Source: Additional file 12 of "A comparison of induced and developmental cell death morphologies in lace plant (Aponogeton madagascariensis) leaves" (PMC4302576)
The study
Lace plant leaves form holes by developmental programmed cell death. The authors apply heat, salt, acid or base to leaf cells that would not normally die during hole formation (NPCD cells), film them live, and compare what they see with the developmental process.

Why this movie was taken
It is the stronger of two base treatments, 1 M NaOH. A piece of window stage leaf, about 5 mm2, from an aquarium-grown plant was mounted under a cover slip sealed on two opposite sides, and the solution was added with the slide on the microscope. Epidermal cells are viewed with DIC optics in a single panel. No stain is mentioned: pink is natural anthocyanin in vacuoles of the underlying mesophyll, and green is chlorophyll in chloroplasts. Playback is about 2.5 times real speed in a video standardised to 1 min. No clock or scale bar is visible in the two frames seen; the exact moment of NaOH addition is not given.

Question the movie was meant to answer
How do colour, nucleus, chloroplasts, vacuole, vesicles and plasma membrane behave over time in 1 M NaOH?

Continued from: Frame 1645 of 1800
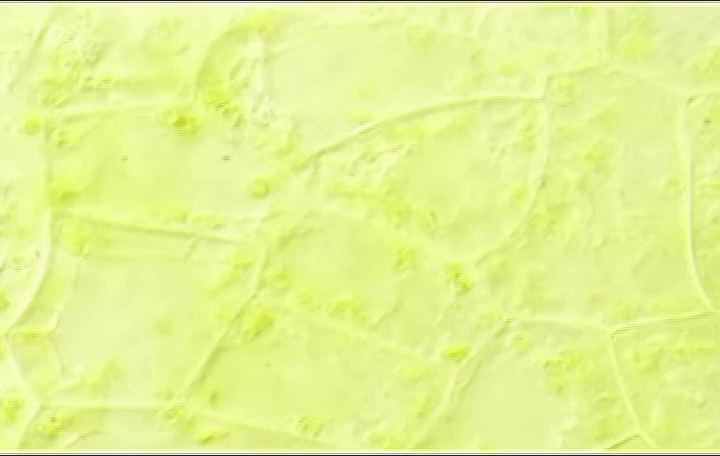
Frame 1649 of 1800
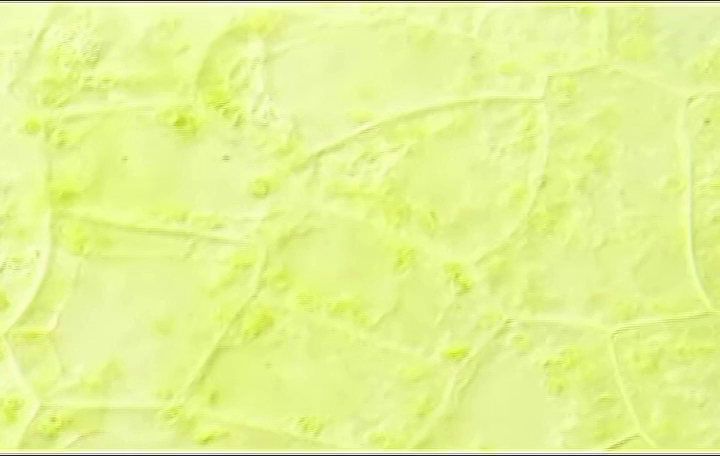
The cells did not visibly change over this roughly 0.3 s of real time, as expected of tissue that base has already killed. The chloroplast remnants beside the wall junction keep their clumped positions, soft edges and green pigment, and those next to the site of the dissolved nucleus do not drift. Nothing streams, no precipitate returns, and no acidic or intermediate anthocyanin tint reappears in any cell. A brief tint at the edge of one clump is no more than video flicker, so it does not suggest pigment conversion there.

The interval is too short to reveal slow pigment breakdown or wall swelling. It does fit the picture of an endpoint in which cellulose walls and pigmented thylakoid remnants outlast the membranes, with no pH barrier left to defend.

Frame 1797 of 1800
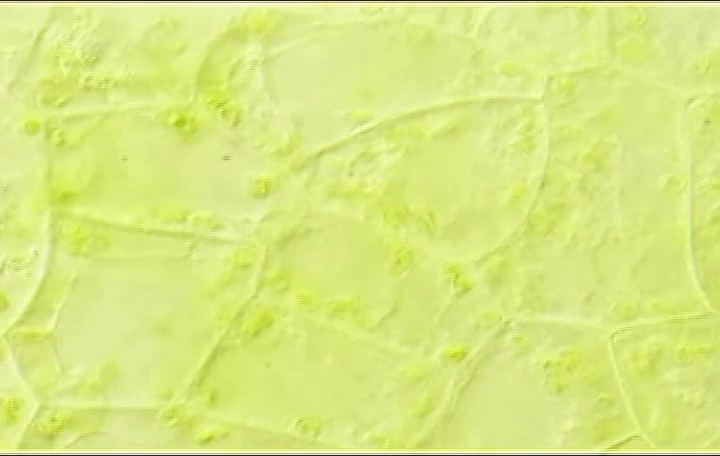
The tissue stays at its chemical endpoint over these last roughly 12 s of real time. The chloroplast remnants keep their clumped positions and pigment, nothing streams, no precipitate re-forms, and no nucleus reappears. A second exposure step early on darkens the whole field, so it does not show returning pigment, and the faint warm tints around some clumps are no larger than video flicker. Debris around the site of the dissolved central nucleus also holds its shape, so the residue is probably already coagulated or trapped against intact walls.

Taken together, the cells went from acidic vacuoles to uniform alkalinity in under a minute, with precipitation, nuclear dissolution and chloroplast damage following the front. Developmental death in lace plant takes far longer: cells in window-stage leaves filmed without added oxidants took about 62 h to die (PMC5486552). Here two nuclei and a third probable one dissolved without first condensing visibly, and no clear plasma membrane retraction was seen, which favours direct chemical lysis. Without a membrane stain, though, the collapsing inner borders cannot be assigned firmly to tonoplast or plasma membrane.

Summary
Lace plant leaf cells keep anthocyanin in acidic vacuoles, bounded by tonoplasts and a thin layer of cytoplasm. Times assume 2.5× playback and run from the movie's start, since NaOH addition is not timed. For about 80 s the cells held these compartments, while granules and some chloroplasts moved slowly, probably by weak streaming, and the left-hand sap lost a little acidic tint. From about 81 s hydroxide swept in as a front, and anthocyanin converted from acidic pink through bluish forms to yellow-green; half-conversion crossed the field in about 25 s. Vacuoles in its path filled with precipitate, then cleared within seconds. Three nuclei (one only probable) lost their texture in turn near 90, 99 and 102 s. Chloroplasts smeared, clumped and merged. By about 118 s only the farthest corner kept an intermediate tint, which had faded by about 137 s. Walls and pigmented chloroplast remnants persisted to 150 s without streaming. The damage spread too fast and too passively for an orderly programme, so direct chemical lysis is the likely cause of death.

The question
The movie answers this partly. Colour is clear: vacuolar sap turns alkaline as a moving front (frames 957–1645). Nuclei are clear: each loses texture within about 1 s and fades without visibly condensing first (1081–1231). Chloroplasts become soft-edged, clumped and probably swollen, yet keep pigment (1105–1425); no size was measured. Vacuoles form transient precipitate that spares the cytoplasm, then clear (1108–1410), and inner borders collapse, probably tonoplasts. Vesicles are poorly answered: fine granules move in the living cytoplasm, but refocusing hides whether new ones form. Plasma membrane is poorly answered too: no clear retraction was seen, whereas the study's 12 M acid film shows both retraction and nuclear condensation; faint borders inside the walls (1557–1797) could be protoplast remnants.

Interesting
First, vacuolar precipitate appears while the pigment is still at an intermediate stage, stops at compartment borders and redissolves. Protein or protein–phenolic complexes may be insoluble only within a pH window. I am confident of the sequence, not the chemistry. Titrating extracted sap and imaging a vacuolar pH dye alongside a protein stain would test this.

Second, the nuclei become smooth at different stages of local pigment conversion: two while it is partial, the central one when it is nearly complete. Vacuolar pigment, partly in underlying mesophyll, may therefore be a poor guide to nuclear pH, or envelope rupture rather than a pH threshold may set the moment. I am fairly sure this is not defocus, since nearby chloroplasts stayed distinct. Imaging tagged histones, a nuclear-envelope marker and a cytosolic pH dye would separate these.

Third, neighbouring compartments mostly fail in sequence, although the left-hand cells went almost together. Tonoplast strength or sap buffering may set each delay, but diffusion from the cut edge or beneath the cover slip could explain the order; I am unsure which. Tracking external pH with a dye during controlled perfusion, and comparing cells at equal distances, would test it.

